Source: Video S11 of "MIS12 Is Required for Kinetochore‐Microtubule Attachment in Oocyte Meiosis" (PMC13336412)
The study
The authors delete Mis12 in mouse oocytes (Mis12 flox/flox; ZP3-Cre) and follow spindle and chromosome behaviour during meiotic maturation, with or without mRNAs injected to put MIS12 back in different forms.

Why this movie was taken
It shows one live Mis12-deleted oocyte injected with mRNA for an H2B-MIS12 fusion, designed to anchor MIS12 on chromosomes. A companion movie shows a Mis12-deleted oocyte without the fusion (both go with Figure 8B). Green is EGFP-MAP4 (microtubules); magenta is H2B-mCherry (chromosomes). Single panel, confocal, 20x objective, 15 z-slices 3 µm apart; how the slices were combined for display is not stated. Oocytes were held in IBMX, then washed into M2 medium for imaging. One frame about every 10 min, 80 frames; the printed clock (h:min:s) runs from 0 to about 13 h 12 min. Scale bar 20 µm in the matching figure, probably the same here.

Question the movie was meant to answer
How do the spindle and chromosomes behave through meiotic maturation when a Mis12-deleted oocyte is supplied with chromosome-anchored MIS12?

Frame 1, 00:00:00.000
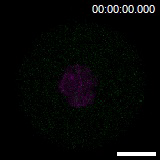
This is a mouse oocyte at the start of meiosis I, and it probably still has its nucleus, the germinal vesicle. H2B-mCherry fills a compartment about 20 µm wide near the cell centre with no separate chromosomes resolved, as expected if bivalents and unbound histone share one nucleus. Its outline is notched, so the envelope could be deforming or starting to break down; one noisy frame cannot settle this. EGFP-MAP4 is weak and spread through the cytoplasm, so no spindle has formed, and no microtubule-organizing centre stands out convincingly from the noise.

IBMX keeps cAMP high and CDK1 low, holding the oocyte in prophase. After washout, CDK1 activation normally dissolves the envelope. Mouse oocytes lack centriolar centrosomes, so acentriolar organizing centres and chromatin-driven nucleation build a microtubule ball that becomes bipolar over hours. Bivalents then align, the spindle moves to the cortex, and homologues separate as a polar body is expelled.

MIS12 belongs to the kinetochore complex that links centromeric chromatin to the microtubule-binding NDC80 complex. This oocyte lacks its own MIS12 and receives H2B-MIS12, which should coat chromatin broadly rather than only kinetochores. The test is whether MIS12 anchored this way supports spindle assembly, chromosome alignment and segregation.

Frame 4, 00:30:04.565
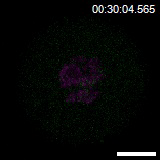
The oocyte has probably broken down its nuclear envelope, and its chromatin is now loosening into separate groups. The H2B-mCherry mass is already lobed by 10 min and looks more compact at 20 min. By 30 min it spreads over about 24 µm, with a gap between one smaller group and the rest. An intact nucleus should keep its round outline and hold back EGFP-MAP4, as it did in the first frame, where MAP4 inside lay below the cytoplasmic level. From 10 min on, however, MAP4 among the chromatin lobes is about 1.4 to 1.7 times the cytoplasmic level, so the envelope probably became leaky within the first 10 min, and the notched outline was probably an early sign of breakdown.

That MAP4 signal may mark the first microtubules nucleating near chromatin, which in normal oocytes push bivalents outward around a microtubule ball. It is still faint, and no ball or poles are visible. The split is not segregation: it comes far too early and without a spindle. Individual bivalents remain unresolved, so H2B-MIS12's effect cannot be judged yet.

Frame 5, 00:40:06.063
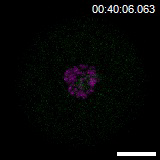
The oocyte has drawn its scattered chromatin back into a single rounded group, probably gathering its bivalents around a newly forming microtubule ball. H2B-mCherry now spans about 18 µm, down from about 24 µm. The gap that isolated the smaller group has closed, and clumps form an uneven ring around a chromatin-poor centre. EGFP-MAP4 inside that ring has risen to two to three times the cytoplasmic level, which fits microtubules nucleating among the chromosomes. A ring around a nucleolus is less likely, because a nucleolus should exclude MAP4.

The clumps are also sharper, and their peak brightness doubles from 30 min while the total H2B signal rises by less than a tenth, so the histone has been packed into smaller bodies, as further condensation would do. The earlier reading of chromatin "loosening into separate groups" therefore described at most a passing state, not lasting dispersal. In normal oocytes, bivalents ride on the surface of such a ball before poles form. This gathering is probably driven by early microtubules or actin and need not depend on kinetochores, so it does not yet test H2B-MIS12.

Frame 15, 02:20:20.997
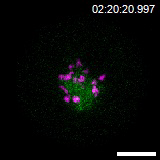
The oocyte has built a substantial microtubule mass, and its chromatin has resolved into separate condensed bodies, probably bivalents, spread around and over it. EGFP-MAP4 strengthens steadily among the chromosomes, already biased toward one flank at 1 h; by 1 h 20 min it is stronger just beyond that flank than inside the group, and by 2 h 20 min it forms a mass roughly 19 µm across. This supports my 40-min picture of microtubules assembling inside the chromosome ring, but the bias suggests that a dominant organizing centre lies to one side, though none is resolved.

As the mass grows, the H2B-mCherry group stretches to about 30 µm by 2 h, with a cluster lagging opposite the microtubules. That cluster then loosens, and the chromosomes come to lie around much of the mass, a few beyond its visible edge. Microtubule pushing and motor transport along its surface probably drive this, but rotation could also shorten the apparent axis.

The mass tapers at its chromosome-free end, but no second pole or metaphase plate exists. Scattered chromosomes are normal this early, so they do not show that H2B-MIS12 has failed.

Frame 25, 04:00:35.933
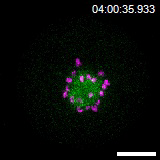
The oocyte has spread its chromosomes around a rounder, denser microtubule ball, but shows no stable pole. The EGFP-MAP4 mass is still about 19 µm across, as at 2 h 20 min, yet its MAP4 level has risen by nearly half, so polymer has been added without the ball growing. Its tapered, chromosome-free end stays bare until about 2 h 50 min. Two bodies then reach that end, and others join by 3 h 30 min, so the taper was not a lasting pole. The mass does not lengthen along any axis in this interval, so there is no clear start at bipolarity.

About 19 condensed bodies are now visible, close to the 20 bivalents expected in a mouse oocyte. Most line the rim and a few overlie the ball, as if spread over its surface, though a prometaphase belt seen end-on could look similar. One sits about 4 µm beyond the edge, so it may be poorly attached. In normal oocytes, chromosome arms and kinesins help move bivalents outward, so this arrangement does not yet show that H2B-MIS12 supports kinetochore attachment.

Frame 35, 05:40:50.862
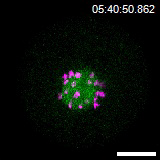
The oocyte still holds its chromosomes around a ball-like microtubule mass, about five hours after probable envelope breakdown, and has not settled on two poles. Normal mouse oocytes reach a stable bipolar spindle about 3.4 h after breakdown (PMC7253481), and the study's control oocyte already had an elongated spindle on its clock by 4 h, so assembly is slow here.

The chromosome ring persists until about 4 h 50 min, then breaks up. By 5 h 40 min, more bodies overlie the ball and others gather along two opposite flanks. A belt seen end-on should tilt into a band, so this scatter weakens that alternative from my last note. The EGFP-MAP4 mass is slightly longer, with one end almost chromosome-free, but a similar bare taper did not last before.

The outlying bivalent, often V-shaped with its limbs toward the ball, stays out until 4 h 50 min and reaches the ball by 5 h 20 min. Microtubules probably recaptured it, although rotation could contribute. Either kinetochores or arms could have made the contact, so H2B-MIS12's role remains untested.

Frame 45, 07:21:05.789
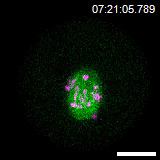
The oocyte has turned its microtubule ball into an elongated, probably bipolar spindle, but has not held its chromosomes in a tight metaphase plate. The EGFP-MAP4 mass lengthens from about 21 to 26 µm, mostly after 6 h 10 min, narrows slightly and brightens, consistent with more polymer being sorted into two broad poles. Lengthening together with brightening makes simple rotation a weaker explanation. The companion oocyte without the fusion elongates its spindle at about the same time, so bipolarity cannot be credited to H2B-MIS12.

Chromosomes leave the surface and form a loose oblique band by 6 h 50 min, with both ends largely bare. The companion's chromosomes stay strung along the whole spindle, so this gathering is the first sign of a function restored by the fusion. By 7 h 21 min they spread over much of the spindle's length again, with one body toward one pole and another just outside near the other.

Several bodies now look like streaks parallel to the long axis, perhaps bivalents stretched by opposing pulls, but chromosomes in the companion are drawn out along the axis to a similar degree, so the streaks alone do not show attachments through H2B-MIS12. Early homologue separation is possible, but no two separate sets exist.

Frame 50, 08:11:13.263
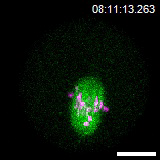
The oocyte has lengthened its bipolar spindle and shifted it toward the nearest cortex, while chromosomes still move in and out of a loose equatorial band. The EGFP-MAP4 spindle grows from about 26 to 30 µm. Its centre moves roughly 6 µm along its long axis, mostly by 7 h 41 min, while the cell outline stays put. Its leading pole is still several micrometres from the cortex. In normal oocytes, actin drives this migration, so it says little about kinetochores.

The bivalent near the trailing pole reaches the band by about 7 h 50 min. The outlier near the leading pole moves back beside the equator between 7 h 51 min and 8 h 01 min, showing active congression by kinetochores or arm-bound kinesins. Meanwhile, two bodies stray toward the leading pole and another lies just outside the opposite flank.

Streaks parallel to the axis persist but remain weak evidence of tension from kinetochores, because similar stretching occurs without the fusion. The band itself says more: most chromatin stays in the middle third of the spindle, whereas the companion oocyte without the fusion never gathers it there. Alignment remains incomplete, and no anaphase sets have formed.

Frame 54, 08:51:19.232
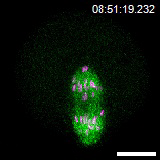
The oocyte has entered anaphase I, pulling its chromosomes into two groups even though it never formed a tight metaphase plate. Until 8 h 41 min they remain scattered in the loose band, with outliers on both flanks, as the EGFP-MAP4 spindle lengthens from about 30 to 33 µm. By 8 h 51 min the groups lie about 19 µm apart on a spindle about 40 µm long, with weaker MAP4 between them. This abrupt split probably follows APC/C-driven separase cleavage of arm cohesin. The spindle's extra 7 µm can account for little more than a third of the separation, so the chromosomes have also moved poleward, although each group still lies about 10 µm short of its pole.

One body reaches the pole farther from the cortex by 8 h 41 min, before the split, and stays there. It may be an unaligned bivalent; oocyte checkpoints can tolerate a few, and checkpoint signalling fails in oocytes lacking NDC80 (PMC7253481). Others trail inside the groups.

The split alone does not show attachments through H2B-MIS12, because the companion oocyte without the fusion also parts its chromosomes as its spindle lengthens. Its groups are strung out farther, however, so the tighter sets here fit better attachment. Equal homologue segregation cannot be counted, and no polar body exists yet.

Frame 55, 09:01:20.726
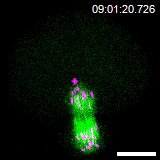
The oocyte is carrying anaphase I into polar body formation, driving one chromosome set to the cortex. The groups move from about 19 to 23 µm apart while the EGFP-MAP4 spindle shortens from about 40 to 36 µm, so chromosomes are closing on the poles, from about 10 to 6-8 µm away. The poleward movement that began with the split therefore continues without further spindle elongation. Pulling with microtubule loss at the ends is likely. Kinetochores could supply it, but chromatin without kinetochores also moves poleward in mouse eggs (PMC2664963), so it does not prove attachment through H2B-MIS12.

The spindle narrows and its leading half now seems to sit in an outpocketing beyond the retreating cytoplasm, probably an emerging polar body; closure is not visible. MAP4, weak between the groups before, is now brightest there on the cortical side, suggesting antiparallel microtubules bundling into a central spindle, which normally helps position the furrow.

Segregation remains untidy: each group spreads about 10 µm along the axis, and the polar outlier now lies just outside the inner end of the spindle, probably destined to stay in the egg.

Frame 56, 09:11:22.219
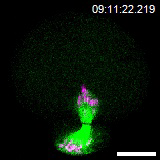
The oocyte is cutting off its first polar body, with the cytokinetic ring probably squeezing the central spindle into a midbody. The MAP4-labelled bridge narrows from about 11 to 4-5 µm within 10 min, while the outpocketing rounds into a lobe about 28 µm wide. A thin MAP4-poor stripe now crosses the neck. Tightly packed antiparallel overlaps often exclude such markers at the midbody, so a true break in the microtubules is less likely. The overlap probably lies at this stripe, and the bright cortical-side patch I assigned to it was more likely flanking bundles.

The chromosome sets are now about 24 µm apart. The outer set fans along the far cortex as its half-spindle bends, while the egg's set gathers at the tapered inner end and the polar outlier now touches it. Faint H2B streaks trail on the egg side, but none visibly spans the neck. H2B-MIS12 is therefore compatible with clearing the cleavage plane, although equal segregation and final abscission remain unproven.

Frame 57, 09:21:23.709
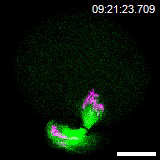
The oocyte has nearly finished pinching off its first polar body, with the cytokinetic ring probably having constricted the central spindle to a narrow midbody. The egg-side EGFP-MAP4 half now tapers from about 5 µm to a point 1-2 µm wide at the neck. The MAP4-poor stripe persists between the halves, which fits a compacted midbody overlap. A severed bridge would look similar, so abscission remains unproven.

The two half-spindles have hinged at this neck. The polar body's half has swung to lie along the egg surface, carrying its chromosomes to one flank as the lobe flattens, while the egg's half tilts the other way. Cortical tension and crowding inside the small lobe probably drive this. The sets remain about 24 µm apart, so poleward movement has probably largely ended.

The polar outlier has merged into the egg's chromosome cap, supporting its retention there. One H2B streak still trails toward the neck, but none visibly crosses it.

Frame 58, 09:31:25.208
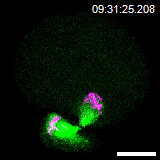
The polar body has gathered its chromosomes at the outer end of its half-spindle, while the egg and polar body remain joined at, or only just separated by, a very narrow neck. H2B in the polar body was strung along the half-spindle; it now forms a compact arc about 10 µm long across the broad end of a MAP4 cone. Late poleward pulling on trailing chromosomes could do this, but the half-spindle has also swung again, so a change in viewing angle may contribute. The smear along the egg surface was therefore not a lasting arrangement.

The sets stay about 24 µm apart, supporting the end of bulk poleward movement. The egg's cap becomes rounder, with one small trailing body still on its flank.

Both halves keep their brightest MAP4 toward the MAP4-poor neck, consistent with stable bundles flanking a midbody. No H2B visibly crosses it, but abscission and equal segregation, and so full rescue by H2B-MIS12, remain unproven.

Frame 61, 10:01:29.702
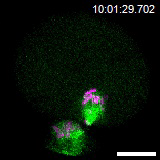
The oocyte is probably moving from meiosis I towards meiosis II, retaining its half-spindle while the polar body's comes apart. Mouse oocytes normally skip interphase here as CDK1 activity rebounds, which fits the egg's still condensed H2B and its MAP4 array, steady at about 18-19 µm long. The chromosome cap opens into arms along the array's flanks by 9 h 51 min, perhaps beginning rearrangement, but no new bipolar spindle or plate is evident.

In the polar body, chromosomes scatter through the lobe by 9 h 51 min, and by 10 h 01 min the dense MAP4 cone is diffuse, suggesting disassembly. H2B dims too, so drift out of focus may exaggerate the loss. The compact arc was therefore transient.

The MAP4 bridge has become a gap with a fleeting speck, perhaps a midbody remnant; abscission is likelier but unproven. Faint H2B specks lie inside the egg array at 9 h 41 min, and from 9 h 51 min a bright body marks its neck-facing tip, possibly a lagging chromosome, so my suggestion that the cleavage plane cleared cleanly looks weaker.

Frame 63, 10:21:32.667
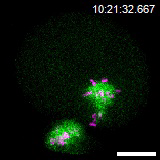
The oocyte is remodelling its leftover half-spindle into a meiosis II array, but leaving some chromosomes behind. The EGFP-MAP4 cone rounds by 10 h 11 min, then broadens from about 12 to 15 µm as its dense part retreats from the neck, leaving a thin tail. Its clumped cap resolves into separate condensed bodies: several form a loose row across the array, and others project from its edges. This fits CDK1-driven reassembly without an interphase, but there is no clear second pole, and the row is not yet a convincing plate.

H2B stretches along the tail toward the neck at 10 h 11 min; by 10 h 21 min, two or three bodies lie at or beyond the tail's end. They are probably lagging chromosomes held near the division site, which weakens the case for clean segregation with H2B-MIS12.

In the polar body, MAP4 strengthens again around clustered H2B, so the disassembly I proposed was either reversed or exaggerated by focus.

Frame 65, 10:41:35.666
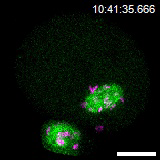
The oocyte has turned its leftover half-spindle into an elongated meiosis II array, but has not aligned the chromosomes. The tail toward the neck disappears by 10 h 31 min, and EGFP-MAP4 becomes a dense ellipse that lengthens from about 18 to 21 µm by 10 h 41 min. Its long axis lies roughly across the old half-spindle axis, suggesting new microtubule growth and sorting rather than simple retention, although rotation may add to it. Two focused poles are not clear.

The row of chromosomes seen earlier did not become a plate: H2B bodies now dot the array's surface and interior. A V-shaped body touches the array with its apex, as a dyad joined at a telocentric centromere might, so a kinetochore contact is possible but unproven.

Some lagging bodies have probably been drawn into the array, but one remains about 8 µm away near the division site, without visible MAP4. The polar body's chromosomes stay scattered, while its MAP4 briefly concentrates on one side, then spreads again, without forming a stable spindle.

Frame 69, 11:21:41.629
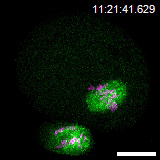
The oocyte has organised its meiosis II array into a barrel-shaped, probably bipolar spindle and is congressing its chromosomes toward the equator. EGFP-MAP4 changes little in length, at about 22 µm, but chromosomes clear first one broad end and then the other. By 11 h 11 min they form a loose oblique band between two largely bare ends, which persists at 11 h 21 min. Microtubule sorting probably built the two poles.

The stray chromosome is gone from the division site by 10 h 51 min, when a body lies at the spindle's near flank; that one has no separate signal by 11 h 01 min. The stray may have been recaptured, but this would take a jump of about 11 µm in ten minutes. A second body lay near that flank at 10 h 31 min, and the stray was already dim, so it could instead have left the imaged depth. Another body sits just outside the opposite flank from 11 h 11 min, so alignment is incomplete.

Congression fits kinetochore attachments through H2B-MIS12, although arm-bound kinesins could contribute. In the polar body, chromosomes keep rearranging within a broad MAP4 array, without a stable plate.

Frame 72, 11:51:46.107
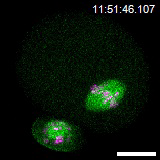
The oocyte is holding its meiosis II chromosomes in a band on a stable bipolar spindle, so it is probably approaching metaphase II, where normal eggs arrest until fertilisation. The EGFP-MAP4 barrel stays about 22 µm long. Its chromosomes spread slightly and break into clumps at 11 h 41 min, then regather into an oblique band by 11 h 51 min, about as deep along the spindle as at 11 h 21 min, so there is no lasting tightening yet. One body still sits toward one pole.

The outlier on the flank joins the band's edge from 11 h 31 min. At 11 h 41 min, V-shaped chromatin there points its limbs outward, and by 11 h 51 min it lies closer in. Apex-first contact fits capture at a telocentric centromere, favouring kinetochore attachment through H2B-MIS12, though kinesins could still help.

In the polar body, MAP4 gathers by 11 h 31 min into a dense ball ringed by chromosomes, resembling the early meiosis I ball, then dims. Microtubule assembly therefore continues there, but without poles or a plate, perhaps because the small lobe lacks enough organizing material.

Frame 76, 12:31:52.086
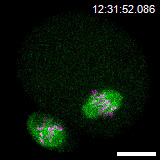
The oocyte has brought its meiosis II chromosomes into a plate-like band, though it does not keep the plate tight. The body near one pole is still separate at 12 h 01 min but is no longer distinct there by 12 h 11 min, so it has probably congressed. At 12 h 11 min and 12 h 21 min H2B-mCherry forms the narrowest band yet, about 5 µm deep, between two bare spindle halves. By 12 h 31 min it is about 7 µm deep. Chromosome oscillation or a tilted plate could explain this modest change; no separating sets suggest anaphase. A few chromosomes persist at or beyond the spindle's flanks.

The EGFP-MAP4 spindle stays about 22-23 µm long, consistent with nearing metaphase II arrest. Sustained congression supports working attachments through H2B-MIS12, but not necessarily correct sister biorientation.

In the polar body, chromosomes scatter and then gather into an irregular central cluster within MAP4 that now fills most of the lobe, still without clear poles.

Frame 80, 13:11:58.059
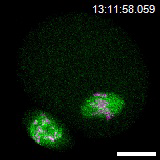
The egg is holding its meiosis II spindle without entering anaphase, probably in or near metaphase II arrest, where high CDK1 and blocked APC/C normally keep sister chromatids joined. The EGFP-MAP4 spindle stays about 22-23 µm long but turns by roughly 12-15°. H2B-mCherry remains an equatorial band between two bare halves, ragged and varying in depth, so the widening at 12 h 31 min was not the start of segregation. Chromosomes persist on both flanks, leaving alignment imperfect.

The polar body keeps rearranging its chromosomes. Its MAP4 array elongates by 12 h 51 min, then rounds up with chromosomes scattered through it, so that lengthening gave no lasting bipolar spindle; rolling of the lobe could contribute.

Overall, this Mis12-deleted oocyte with H2B-MIS12 completed a bipolar spindle, anaphase I and polar body extrusion, then rebuilt a spindle. The companion oocyte without the fusion does all of this too, but its chromosomes stay strung along both spindles and form no plate. What the fusion most plausibly restores is therefore congression, loosely in meiosis I and better in meiosis II; accurate segregation still needs chromosome counts.

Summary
The oocyte builds its spindle without centrioles, using chromatin and probably acentriolar organizing centres. Its nucleus probably opened within the first 10 min, when EGFP-MAP4 entered it, and its chromatin condensed by 40 min. Microtubules first gathered among the chromosomes; by 4 h about 19 condensed bodies, probably bivalents, surrounded a ball about 19 µm across. The ball became a bipolar spindle by about 7 h 20 min, slowly for a mouse oocyte, then moved toward the cortex. Chromosomes congressed into a loose band but never held a tight plate. Anaphase I was visible at 8 h 51 min: spindle elongation explains little more than a third of the first separation, and poleward movement the rest. The polar body pinched off from 9 h 01 min to about 9 h 30 min. The egg kept its chromosomes condensed and turned its half-spindle into a meiosis II spindle, with a band by 11 h 11 min. It still held this spindle at 13 h 12 min, consistent with metaphase II arrest, although alignment was imperfect.

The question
Partly answered. With H2B-MIS12, this Mis12-deleted oocyte assembled a bipolar spindle, congressed most chromosomes, separated them in anaphase I, extruded a polar body and built a meiosis II spindle. The companion oocyte without the fusion also elongates its spindle, divides its chromosomes, extrudes a polar body and rebuilds a spindle, so these steps do not show rescue. The difference is alignment: before anaphase I the chromosomes spread about 3-6 µm (r.m.s.) along the spindle here, 7-8 µm in the companion and about 2 µm in a control oocyte at metaphase. In meiosis II they form a band here and none in the companion. The key frames are 6 h 50 min, 8 h 51 min and 13 h 12 min. The movie therefore supports a partial rescue of congression. One oocyte per condition cannot prove it, nor show kinetochore attachment or equal segregation, because kinetochores are unlabelled and chromosomes cannot be counted.

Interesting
First, the oocyte entered anaphase I with a loose band and one chromosome at a pole, at 8 h 51 min against about 10 h 30 min in the control oocyte. The checkpoint may tolerate this or be weakened, as it is without NDC80 (PMC7253481). Chromatin-wide MIS12 need not be the cause: an oocyte rescued with ordinary Mis12 mRNA also divides with two chromosomes at one pole. MAD2 and securin imaging, comparing H2B-MIS12 with wild-type MIS12, would test this.

Second, two or three bodies lay near the division site at 10 h 21 min. Some later joined the meiosis II spindle, but one may have been lost from view. They could be late-separating homologues or loosely attached dyads. Lagging is likely, but their identity is uncertain. Tracking labelled centromeres and counting chromosomes in eggs would distinguish these.

Third, the polar body kept condensed chromosomes and repeatedly reshaped its MAP4 array to the end, without a stable spindle. Polar bodies of Mis12-deleted oocytes without the fusion do much the same, so the fusion is not needed for it. CDK1 may stay active there while organizing material is short, or MAP4 overexpression may stabilise microtubules; both are guesses. A CDK1 sensor, pericentrin staining and uninjected controls would help.

